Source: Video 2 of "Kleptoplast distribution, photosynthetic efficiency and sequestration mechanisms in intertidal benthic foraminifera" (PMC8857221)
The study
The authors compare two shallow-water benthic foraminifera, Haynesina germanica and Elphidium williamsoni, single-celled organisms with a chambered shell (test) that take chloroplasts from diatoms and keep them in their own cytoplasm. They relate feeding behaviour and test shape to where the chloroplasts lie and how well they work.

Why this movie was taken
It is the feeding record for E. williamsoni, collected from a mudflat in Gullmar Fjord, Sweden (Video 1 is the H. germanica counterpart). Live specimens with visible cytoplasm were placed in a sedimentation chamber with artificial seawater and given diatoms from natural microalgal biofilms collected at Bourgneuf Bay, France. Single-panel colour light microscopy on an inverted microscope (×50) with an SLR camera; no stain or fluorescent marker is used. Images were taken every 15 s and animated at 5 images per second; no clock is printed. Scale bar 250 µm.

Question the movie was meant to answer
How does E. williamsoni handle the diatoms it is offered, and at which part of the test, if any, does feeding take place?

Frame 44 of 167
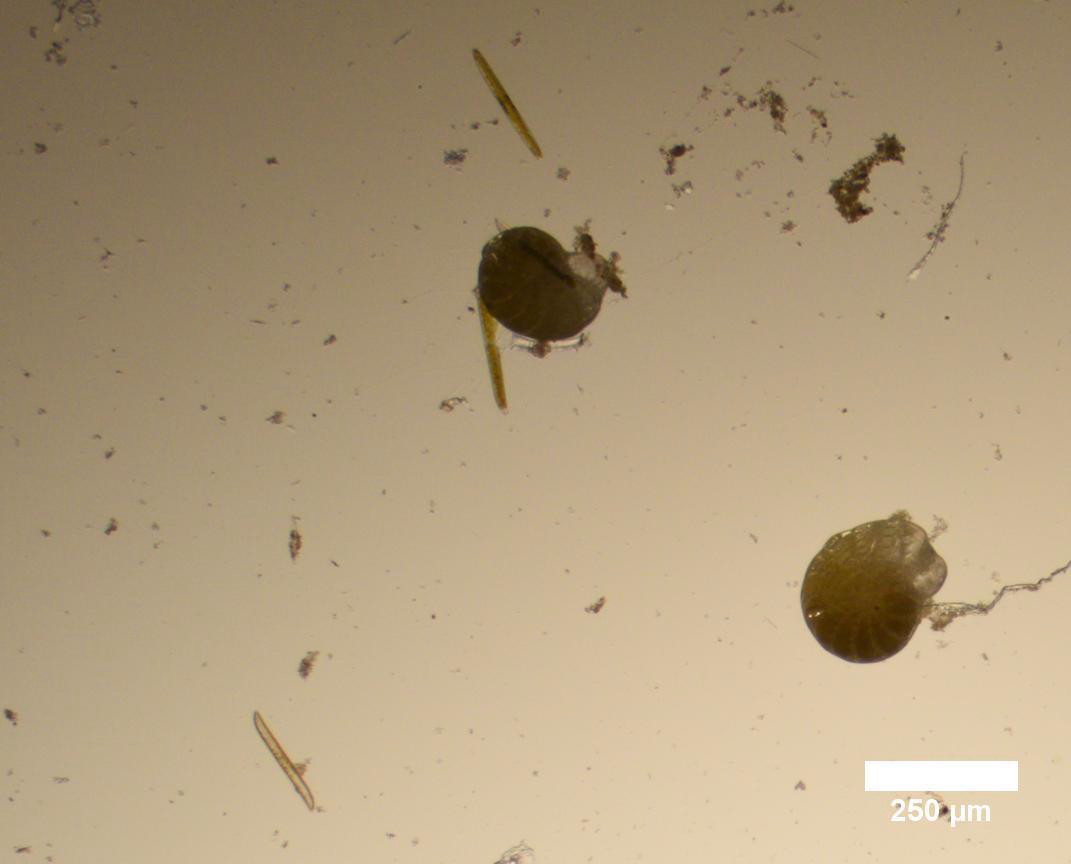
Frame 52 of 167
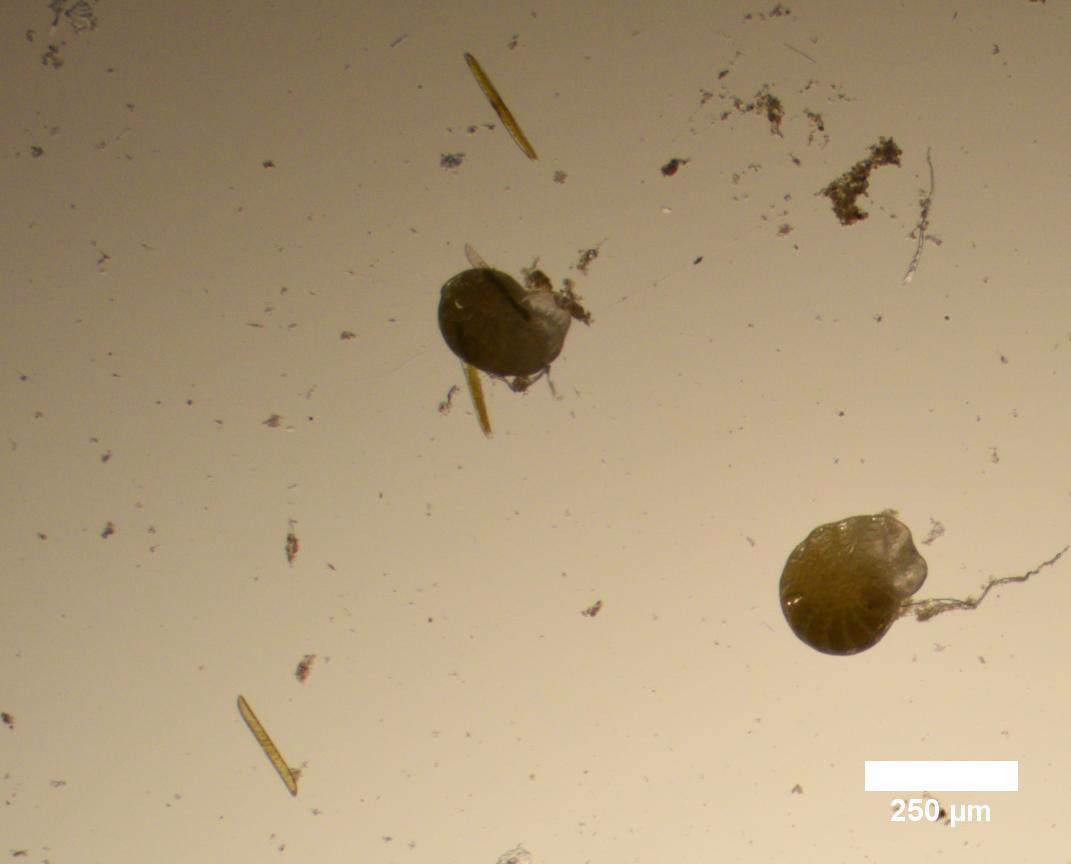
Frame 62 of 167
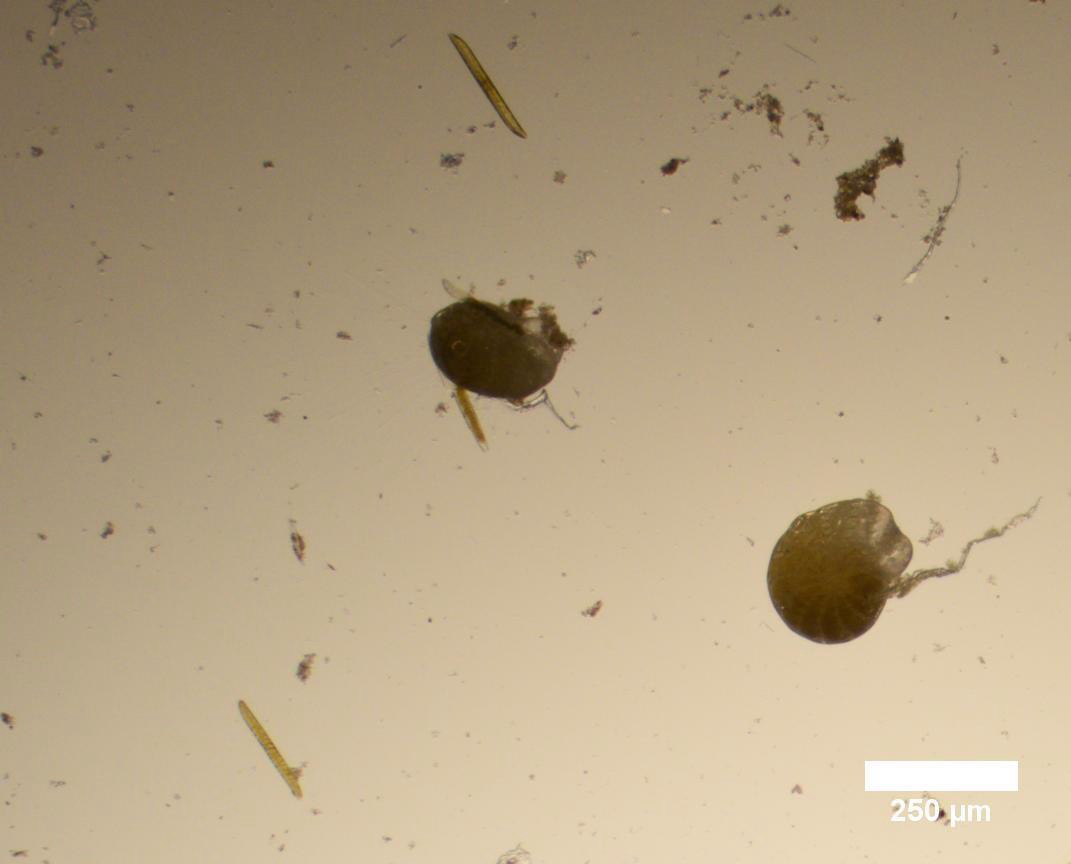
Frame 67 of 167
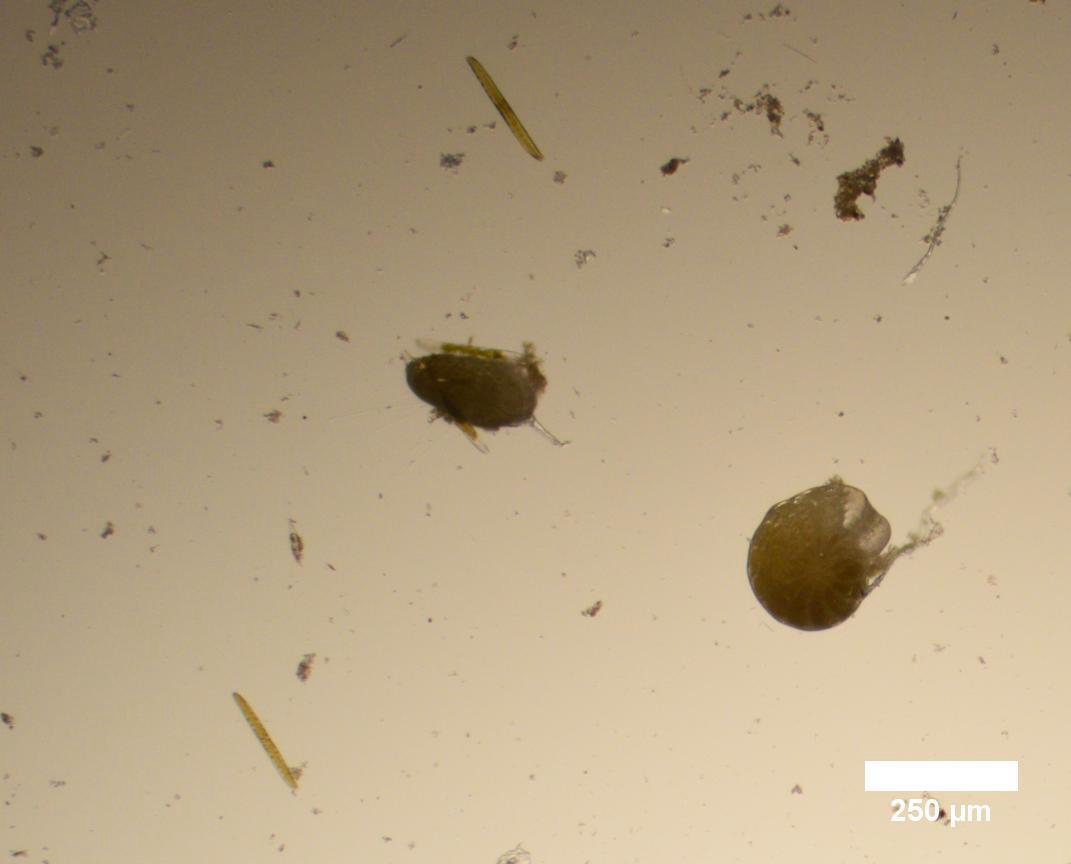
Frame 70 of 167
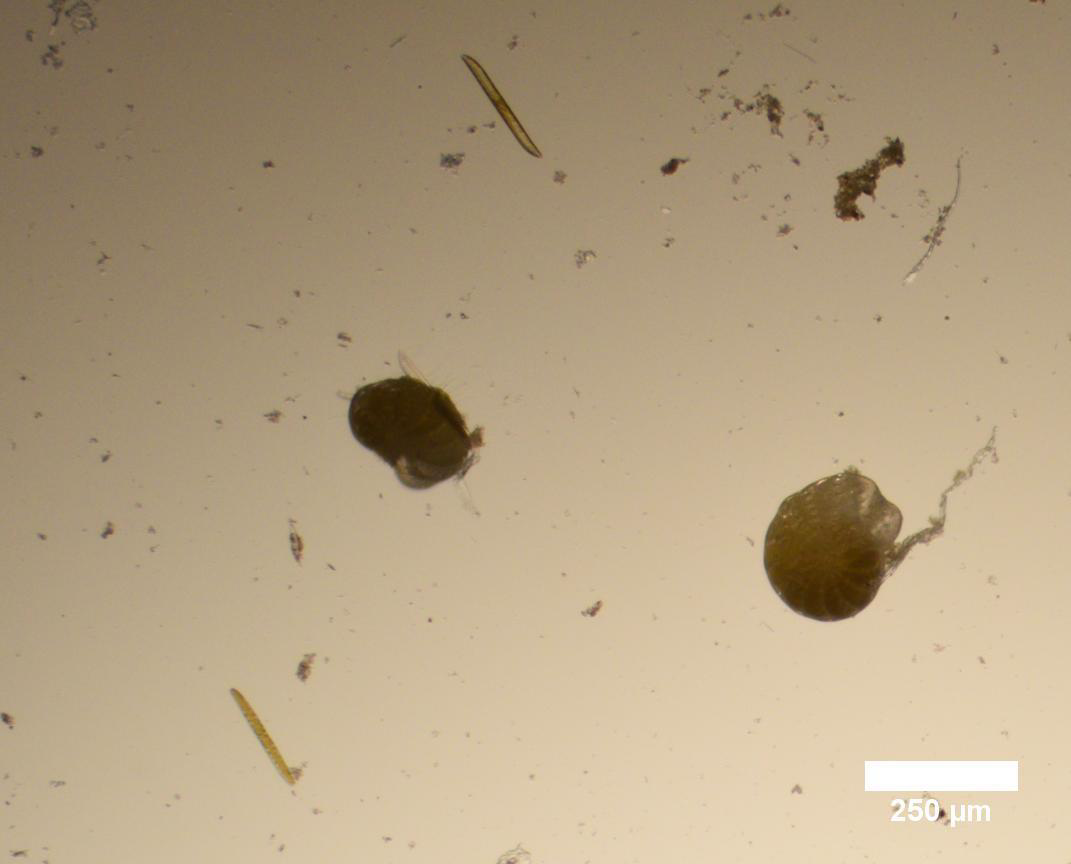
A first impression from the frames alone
A large diatom loses its contents outside the shell within about 13 min while its frustule keeps its full length. The frames show a pigmented frustule ~210 µm long touched near frame 40. Its tips clear by frames 62-67, the pigment shrinks to a short middle rod by frame 70, and no dark rod is left by frame 97. Two clear ends stay in line ~210-215 µm apart. Benthic foraminifera are known to extract diatom plastids, and Haynesina germanica is reported to crack frustules near its aperture. Here no snapped or shortened frustule is seen. I infer extraction through separated valves or girdle bands, or by pseudopodia entering the frustule. The exit route and the entry of plastids into the cell are not visible.

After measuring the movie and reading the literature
Foraminifer empties a diatom outside its shell
In one filmed case, a single-celled shelled predator held a long diatom against its shell until the coloured contents disappeared within about 14 minutes, leaving a clear case of about the same length outside; the source paper already describes such emptying, and whether the case was cracked cannot be told.

The opening cannot be seen: no test available here tells a cracked frustule from one opened between its parts, and entry of plastids into the cell is invisible. What is seen is one event, in one of two prey on one of two Elphidium williamsoni in view.

A long brown diatom is touched at frames 40-41 on the margin away from the pale chambers. Its contents withdraw from the free tip: the clear zone grows from 8 µm at frame 44 to 35 µm at frame 67. A dark mid-length rod stays until about frame 94 and is not seen at frames 97-98, about 14 minutes after contact at 15 s per frame. Later the free end has a pigment maximum of 0.07-0.14, against 1.2-2.2 before. Rolling is a real confounder: an untouched diatom lost 62% of its summed signal by rolling, but it remained coloured (99th percentile at least 0.34 in all free-diatom frames sampled). At frame 105 the prey's maximum still touched that value. The clear case measures about 217-224 µm against about 214 µm before, within reading error. Identity across a large turn between frames 69 and 70 is inferred.

Two corrections are needed. Some of the reader's 'clear tips' belong to an older prey already held at frame 1. That prey looks fainter late in the movie, but measurement did not confirm emptying. And constant length is weak evidence against cracking, because two aligned halves have the same total length. At frame 166 the outline has an 18 µm interruption near its middle and bends 9 degrees (7-10 with shifted traces), against 2 degrees or less in four traced edges of two free diatoms. Against this, frame 167 could not be measured, one frame of a mask control reached 15.8 degrees, and the case lies beside a bright shell margin. It is a hint only.

The source paper, citing this very movie, reports extracellular cracking and extraction on the dorsal side of E. williamsoni, where the toothed fossettes lie. Its Fig. 2 shows those teeth and Fig. 1 the aperture teeth of Haynesina germanica; neither shows a broken diatom. The supplement holds captions only. Video 1 shows one similar emptying in H. germanica. Another paper describes that species keeping emptied frustules outside its shell.

What remains is small: an emptying time for one prey, and the remark that this movie does not resolve the inferred cracking. The finding is ordinary and already in the source.

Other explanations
About the opening (given emptying): extraction between valves or girdle bands, or by pseudopodia through an existing gap, uncracked (about 0.4): for, smooth tips and constant length; against, no separation resolved. Other or unresolvable route about 0.1. The f166 gap and bend being optical or a normal convex valve outline: about even odds; no clear free diatom in the same broad view was available as a control.
About the emptying itself: protoplast contracted and hidden rather than removed (about 0.02): early tip clearing fits, but nearly the whole outline is clear at f166. Roll, focus or display (about 0.01): roll cut a free diatom's signal by 62%, yet it stayed visibly coloured, while the prey fell to 0.07-0.14. Swap with another empty case (about 0.02): the turn between f69 and f70 is large, and identity across it rests on rod, clear end and length.

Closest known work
PMC8857221 (source; opened): nearest. Same movie and same event: emptying outside the test on the dorsal side, stated as cracking. Left over: an emptying time for one prey, the unchanged total length, and that the cracking is not resolved in this movie.
PMC9666909 (opened, passages): says H. germanica cracks large frustules and sucks out contents while keeping the frustule outside the shell; other species.
PMC3866275 (opened, passages): H. germanica teeth with impaled diatoms; cites Austin et al. 2005 for extracellular cracking and content removal. Austin 2005 not opened.
Searches for opening between valves or girdle bands by protists gave no close match.

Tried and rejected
First automatic edge trace at f166 wandered and gave 35.6 deg; replaced (9.0 deg) and checked by hand (11.5 deg). One control strip (f57) missed its diatom. Earlier draft claims dropped: that the older prey also empties (rod pixels under 0.8 of test brightness: 206, 361, 380, 287, 347, 163, 214, 742 at f119, 133, 141, 150, 156, 160, 163, 167; noisy, and f167 has a new dark patch; the eye sees the rod fade in a check, the measure does not settle it); that free diatoms keep a constant pigment signal (they do not); that the f68 mean shows emptying. Splitting valves as the cause of changing width: not resolved, rolling explains it.

